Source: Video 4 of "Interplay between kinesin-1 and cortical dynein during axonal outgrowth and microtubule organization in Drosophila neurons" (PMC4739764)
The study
The authors follow markers of microtubule plus-ends and minus-ends in cultured Drosophila neurons and S2 cells, at different stages of process growth, to learn how microtubule motors organize microtubules.

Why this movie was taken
It looks at S2 cells early in process formation, with filming started 5 min after plating. S2 cells form thin cellular processes when actin is impaired; the methods give 0.5 µM Latrunculin B. No knockdown is mentioned. Green is GFP-CAMSAP3, which labels microtubule minus-ends; red is the plasma membrane (CellMask Deep Red dye). Spinning disk confocal, 100x lens. The file opens with a text card; a later part shows one process enlarged, probably after a wider view of the cells. In the matching figure, green arrows mark the most distal CAMSAP3 dot and magenta arrows the process tip. The clock is in seconds and reads 115 sec at the end; the frame interval is not clearly stated. Scale bars 10 µm and 5 µm (probably wide view and enlargement).

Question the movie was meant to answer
Where are microtubule minus-ends in a process over time, and how does their position relate to that of the process tip?

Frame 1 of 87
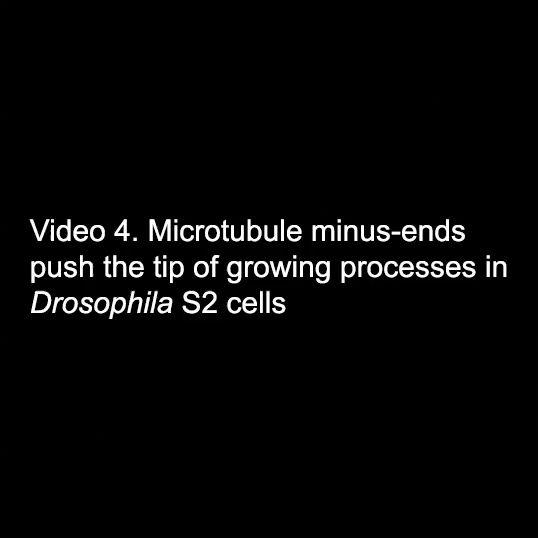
S2 cells are rounded, blood-cell-like Drosophila cells whose actin cortex normally resists their microtubules. Latrunculin B binds actin monomers and weakens that cortex, so microtubules can deform the plasma membrane into thin processes, a simple stand-in for a neuron's first neurites. Each microtubule has a dynamic plus-end and a slower minus-end. GFP-CAMSAP3 binds and stabilises free minus-ends, so its dots report where they sit, while CellMask outlines the membrane and gives the position of the process tip.

Other work shows that kinesin-1 can grip one microtubule with its tail and walk toward the plus-end of another, sliding antiparallel microtubules apart with their minus-ends leading. If such sliding drives early outgrowth, a CAMSAP3 dot should sit at the tip and advance with it. If plus-end polymerisation drives it, minus-ends need not keep pace with the tip. Co-movement would favour sliding, but would not by itself identify the motor or prove that the microtubule pushes.

No cell is visible yet: this frame is a title card stating the authors' conclusion, that minus-ends push the tip. The state of the cells, filmed from 5 min after plating, when processes should just be starting, remains to be seen.

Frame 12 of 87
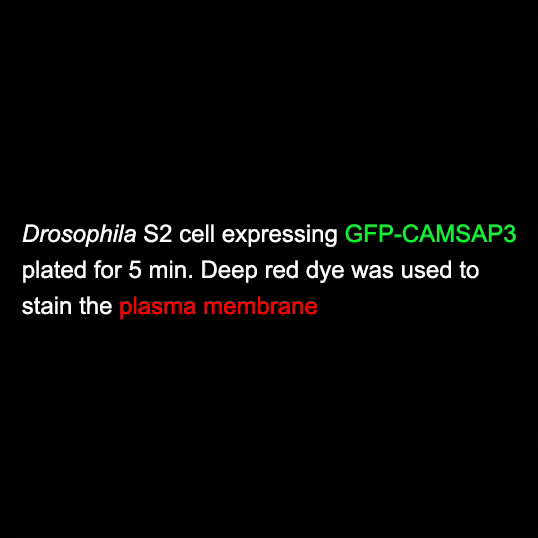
No cell is visible yet, so the system has shown nothing new: a second text card only confirms an S2 cell expressing GFP-CAMSAP3, plated for 5 min, with its plasma membrane dyed. At that age the cell has probably only just attached, so any process it carries should be short and young. That is the stage when sliding microtubules would be expected to do most of the pushing.

CAMSAP3 is the mammalian relative of the fly's own minus-end protein, Patronin. In other cells, CAMSAP proteins recognise free minus-ends and protect them from depolymerising. A dot that travels would therefore most simply mean that a stabilised microtubule is being moved, since minus-ends grow slowly at best. One dot could still mark several bundled minus-ends, and ends without enough CAMSAP3 would go unseen.

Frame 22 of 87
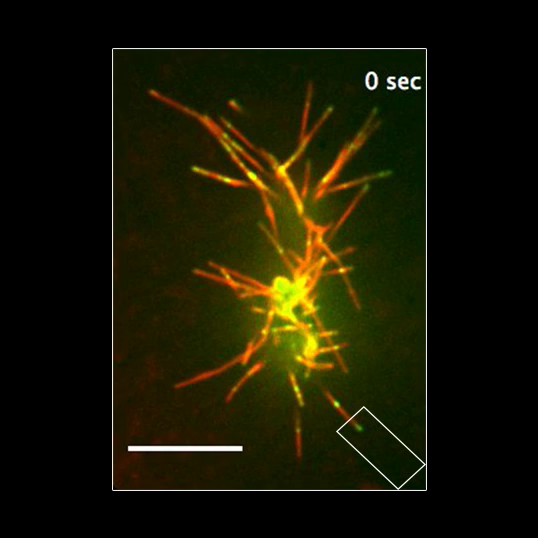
The S2 cell has already turned much of its surface into thin, mostly straight processes, several of them 5 to 10 µm or longer. This corrects my expectation that they would be short: with the actin cortex weakened, stiff microtubules probably deform the membrane within minutes. Some processes look detached from the cell body, most likely because their bases lie outside the thin confocal plane.

CAMSAP3 is concentrated near the cell centre, but it also forms dots along the processes and at several tips, so some minus-ends already lie far out. The process chosen for enlargement has one dot at its tip and another about 3 µm behind, with empty space ahead. A minus-end at the leading tip is what sliding predicts, though the clock reads 0 sec and no movement has been shown. Other tips carry less: that of the long distal process on the opposite side has only a faint dot, and that of the long process at the lower side has none. Plus-ends or minus-ends with too little CAMSAP3 may occupy them.

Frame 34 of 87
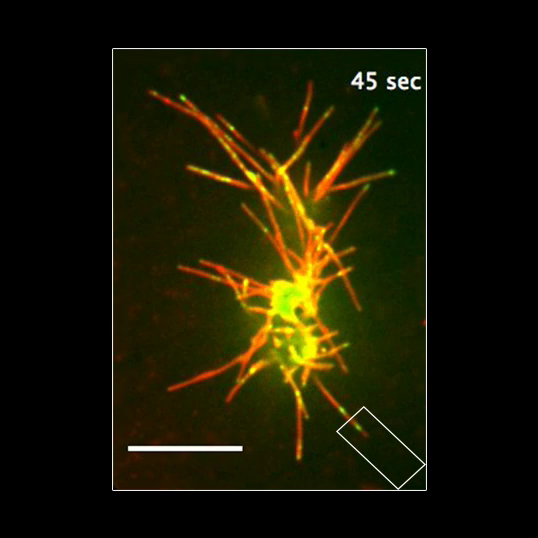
The cell is still pushing out processes, and some minus-ends travel outward with them. Near the long distal branch opposite the boxed process, a bright CAMSAP3 dot at the end of a process moves outward by about 2 µm between roughly 20 and 45 sec. In a process between that branch and the cell centre, the tip and a dot about 3 µm behind it both advance roughly 2 µm from 0 to 45 sec, keeping their spacing. CAMSAP-bound minus-ends grow only slowly in other work (PMC6469034), so whole microtubules are probably being transported. The motor remains unidentified.

In the boxed process a minus-end advances with the tip, then withdraws. By 10 sec its distal signal has split into two dots, and the front one goes out with the tip, about 1 µm by 15 sec. That dot then slides back, and from 25 sec a single brighter dot lies up to about 1 µm behind a bare tip that keeps most of its gain. The distal CAMSAP3 signal does not fall as two dots become one, so the front microtubule probably slid back beside its neighbour rather than fading. Another microtubule may hold up the bare tip, or the membrane may recoil slowly. Elsewhere some tips without an obvious dot also advance, so a visible minus-end at the tip is not required for growth.

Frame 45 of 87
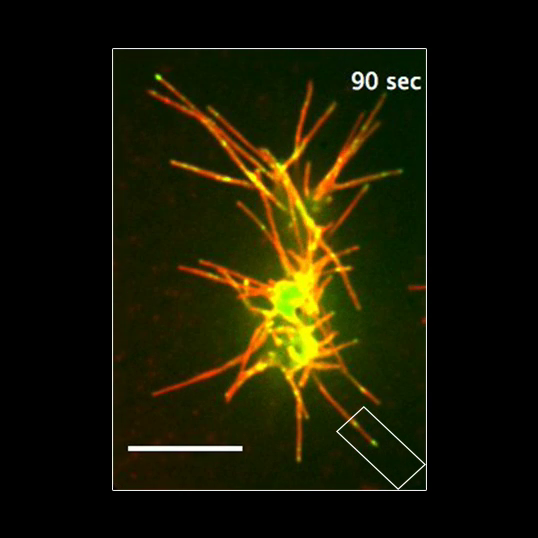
Minus-ends now drive closer to the tips. In the boxed process, the trailing CAMSAP3 dot jumps forward by about 1 µm between 45 and 50 sec, roughly 0.2 µm/s, and reaches the tip before the tip itself moves. Dot and tip then advance together by about 1.5 µm until 80 sec, and slip back slightly by 85 sec. This order fits a microtubule reaching the membrane and pushing it, but does not prove it. The rear dot drifts inward while the tip starts to advance, then runs outward by over 2 µm between 65 and 80 sec, so separate microtubules are probably being transported.

A process on the same flank as the box, just below the distal branches, repeats this uncoupling. Its minus-end slides back by nearly 2 µm between 55 and 65 sec, yet the bare membrane keeps its length. By 90 sec a dot is at the tip again, and the tip has jumped outward by 0.7 µm.

The brightest minus-end, on the long branch opposite, stays at its tip for nearly 3 µm, covering over a third of that in the last 10 sec. Sliding need not explain every process: the long one at the lower side of the cell gains over 1 µm, slowly and steadily, without an obvious terminal dot. Another process beside the boxed one probably entered focus.

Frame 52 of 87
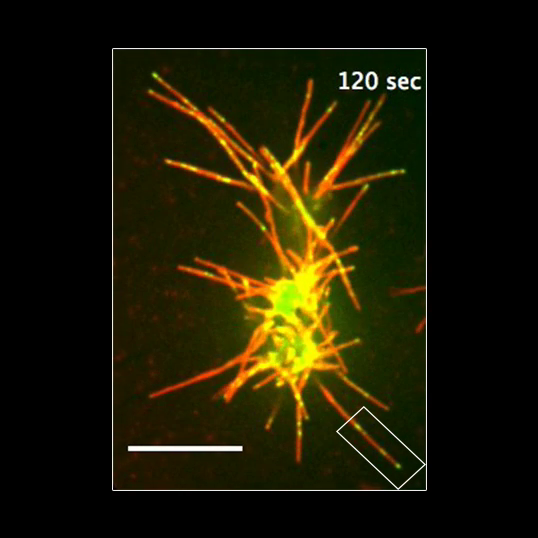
The minus-end at the tip of the boxed process now makes its clearest run. Tip and CAMSAP3 dot resume outward together from 90 sec, gaining about 3.5 µm by 110 sec, roughly 0.2 µm/s. Capped minus-ends are not known to polymerise near that speed, so a motor is probably carrying the whole microtubule. Then both slip back together by about 0.7 µm by 120 sec. Membrane tension may push the microtubule back when the motor's grip weakens.

The rear dot hardly moves during this run, so its spacing from the distal dot roughly doubles to about 5 µm. That argues against one rigidly moving bundle; the microtubules seem to move independently, with fainter dots in between.

Tip and minus-end part in the straight process on the cell side of the boxed one. Its two outermost dots slide inward together by nearly 2 µm between 100 and 120 sec, while the tip stays put, so membrane recoil cannot be what drives them back; an inward-pulling motor could.

Elsewhere, the brightest minus-end stalls before creeping outward, while the process beside the boxed one gains about 1 µm without an obvious terminal dot. A short process with a dotted tip appears under the cell by 95 sec, perhaps coming into focus.

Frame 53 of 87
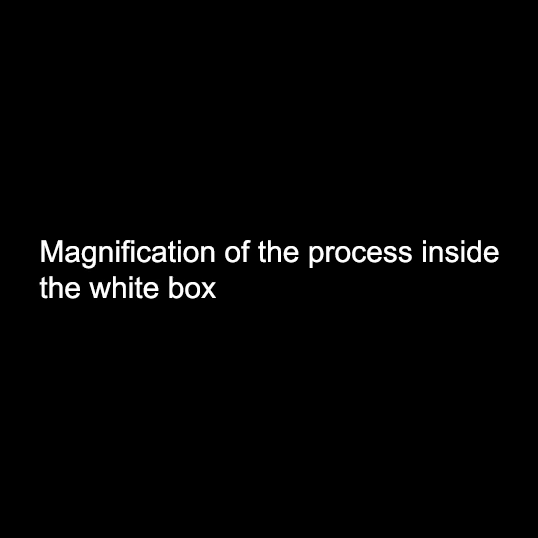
The cell shows nothing new here: a text card announces that the boxed process will be shown enlarged. The wide view ended at 120 sec with that process still extended and a CAMSAP3-capped minus-end at its tip, despite the small slip backward.

The enlargement will probably replay the same process, so it would sharpen the evidence without adding an independent example. It should help show whether the minus-end reaches the membrane before the tip advances, as a pushing microtubule should, and whether the two slip back together. It may also show whether the fainter dots behind move separately, which would support several microtubules sliding independently. This process was selected, and other tips in the cell advanced without an obvious CAMSAP3 dot, so it cannot show how common minus-end-led growth is.

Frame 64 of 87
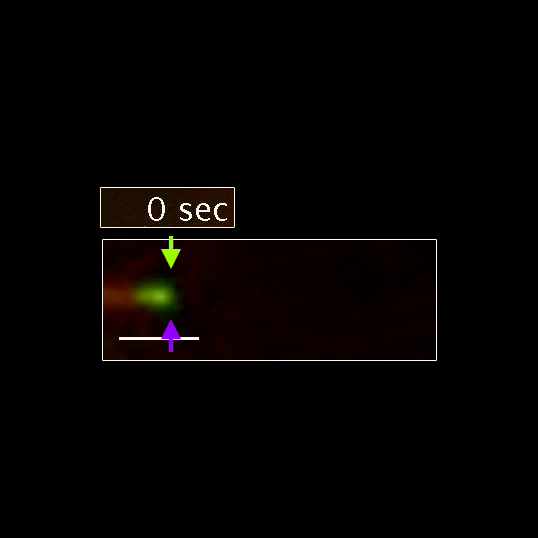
At the start of this replay, the process already has a CAMSAP3-capped minus-end at its tip: the arrows for the most distal dot and the membrane tip coincide at 0 sec, with empty space ahead. The microtubule is therefore positioned to push from the outset, though one still frame cannot show that it does. This is the same process as before, so it adds detail but not a second case.

The CAMSAP3 signal is elongated along the process. On the wide view's scale, where its bar is taken as 10 µm, the signal is about 0.8 µm long, more than a single minus-end should look after optical blur. Several staggered minus-ends, or CAMSAP3 coating a stretch of lattice behind one end as its relatives do in other cells (PMC6469034), could produce this. The bar drawn here then spans under 2 µm; reading it as 5 µm would make this thin process over 1 µm wide, which is implausible. Membrane dye is clear only behind the dot, so a small gap between minus-end and membrane could go unseen. The rear dot lies outside the boxed area at this time, so this view will test tip coupling better than independent sliding.

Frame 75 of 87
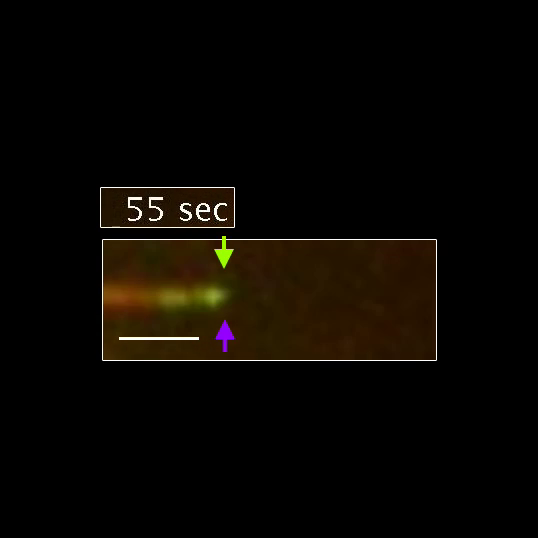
The process grows in bursts, gaining length only when a minus-end is at its tip. On the wide view's scale, tip and distal CAMSAP3 dot advance about 0.9 µm together in the first 10 sec, then nearly stop. By 25 sec the most distal dot lies about 0.7 µm behind the tip, and by 30 sec about 1.1 µm, while a faint membrane sleeve stays ahead of it with no net advance until 45 sec. By 50 sec a dot is back at the tip, which has not yet moved; by 55 sec both have gone about 0.3 µm farther. The minus-end therefore arrives first and the tip advances afterwards, as a pushing microtubule should make it do.

The elongated signal resolves into two dots by 10 sec, which probably mark staggered microtubules. A single brighter dot appears during the pause and two again at 55 sec, so the front microtubule probably slid back beside its neighbour, then forward at about 0.2 µm/s. The distal CAMSAP3 signal did not fall when the two became one, which makes fading or defocus of the front dot less likely.

The extended sleeve shows that a visible minus-end is not needed to hold the tip; another microtubule or slow membrane recoil might do so.

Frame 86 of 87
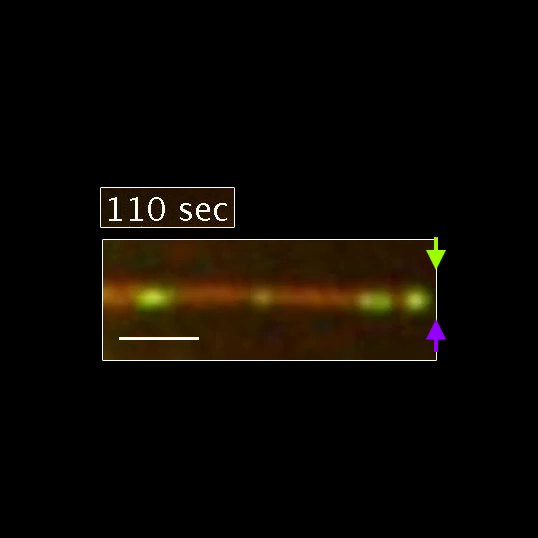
The minus-end now leads the tip through the process's longest extension. Tip and leading CAMSAP3 dot advance together from 55 to 80 sec, slip back about 0.3 µm and pause until 90 sec, then run about 3.5 µm without visible separation until 110 sec, at nearly 0.2 µm/s. No membrane sleeve opens ahead, which fits a pushing microtubule, although a membrane pulled forward with the dot attached would look similar. At that speed transport is likelier than minus-end growth, which is slow in other work (PMC6469034).

The rear dot comes into this stretch of the process by 80 sec, jerks back about 0.7 µm as the tip slips, and recovers by 95 sec. It then creeps outward by only about 0.2 µm while the front accelerates, so their spacing more than doubles. The single front signal separates into a leading dot and trailing ones, some left far behind. Minus-ends that had been stacked are therefore probably on separate microtubules sliding at different speeds, as motors engaging each one independently would produce.

The shared slip at 85 sec suggests that front and rear microtubules are sometimes still linked, or that both lose their grip when load on the process rises.

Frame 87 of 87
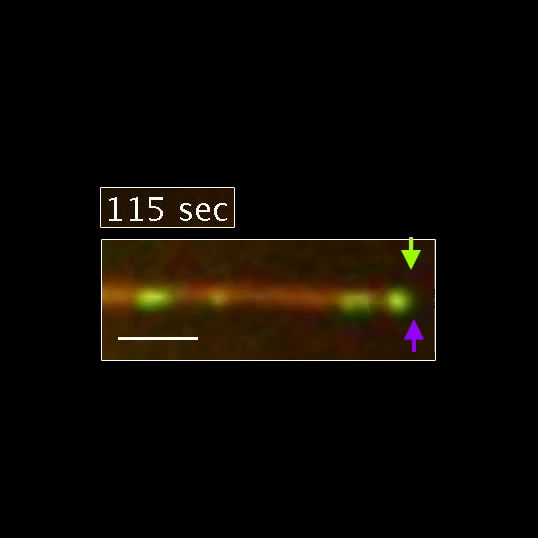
The tip now gives back ground, and its minus-ends retreat with it. Between 110 and 115 sec the leading CAMSAP3 dot slips back by about 0.4 µm, on the wide view's scale, and the signal just behind it retreats by the same amount. The membrane follows closely and no clear empty sleeve is left ahead. Membrane tension probably pushes the front microtubules back when the motors' grip weakens, though a motor pulling inward could do the same.

The bright rear dot stays still, so the shaft as a whole is not retracting. A faint dot between them shifts back by about 1 µm, if it is the same one. That is over twice the recoil at the tip, so it may be a microtubule sliding inward separately at about 0.2 µm/s.

In this process, tip and minus-end are closely coupled both ways, apart from the earlier separation. Two other processes of this cell showed minus-ends withdrawing while the tip stayed, so the coupling is not obligatory. Without a motor perturbation, the movie supports minus-end-led pushing but cannot prove it or name the motor.

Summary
Latrunculin B weakens the S2 cell's actin cortex, so its microtubules probably deform the membrane into thin, straight processes. Several were already 5 to 10 µm long at 0 sec, some with CAMSAP3-capped minus-ends at their tips.

Over 120 sec, the cell lengthened several processes. The brightest minus-end, on the long branch opposite the boxed process, stayed at its tip through about 3 µm of advance between 45 and 120 sec.

The enlarged process grew in bursts. Tip and distal dot advanced about 1 µm together by 15 sec, then the dot fell behind while the membrane held its position. A dot was back at the tip by 50 sec, before the tip moved again, and led a further 1.5 µm of growth to 80 sec. The longest run, about 3.5 µm, lasted from 90 to 110 sec, before both slipped back.

The fastest dots moved at about 0.2 µm/s, taking the wide view's bar as 10 µm. Minus-ends grow slowly in other work (PMC6469034), so motors probably transported whole microtubules. Kinesin-1 slides microtubules in S2 cells (PMC7021487), but this movie does not test it. Membrane tension may have driven the slips.

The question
Partly answered. Minus-ends lie along the shafts, near the cell centre and at many tips. In the enlarged process, a minus-end is at the tip at 0 sec (frame 64), again at 50 and 55 sec (frames 74 and 75), and through the long advance and final slip (frames 86 and 87). Between about 25 and 45 sec it trailed the tip by about 1 µm or less, and the process gained no net length. It returned to the tip before growth resumed.

This order supports pushing, but an attached minus-end on a membrane pulled forward would look similar during the runs. The wide view adds other dotted tips that advance (frames 34 and 52), but some tips advance without an obvious dot, and in two other processes minus-ends withdrew while the tip stayed. No motor was perturbed, so the driver remains unidentified.

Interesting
1. Minus-ends in one shaft separate: by 115 sec, a bright rear dot lies over 5 µm behind the leading one. Earlier, the rear dot drifted inward as the tip began to advance. Motors may slide each microtubule independently. I am fairly confident of the separation, less so of dot identities. Photoconverting short tubulin segments, with and without kinesin-1 knockdown, would test this.

2. A membrane sleeve holds its length after the visible minus-end withdraws, in three processes: the boxed one (25 to 45 sec), one on the same flank below the distal branches (60 to 85 sec, gap up to 2 µm) and one next to the box (105 to 120 sec). Yet tip and minus-end retreat together in the boxed process at 110 to 115 sec. Another microtubule may support the sleeve, or membrane recoil may be slow. Confidence in the withdrawals is good, in the cause low. Tubulin imaging would reveal hidden support, and altering membrane tension would test recoil.

3. The long process at the lower side of the cell gains over 2 µm without an obvious terminal dot, mostly at a steady 0.03 µm/s rather than in bursts. A growing plus-end, or a minus-end with little CAMSAP3, may push it. The advance is clear, the cause unknown. Imaging EB1 with CAMSAP3, then damping microtubule dynamics, would separate these.

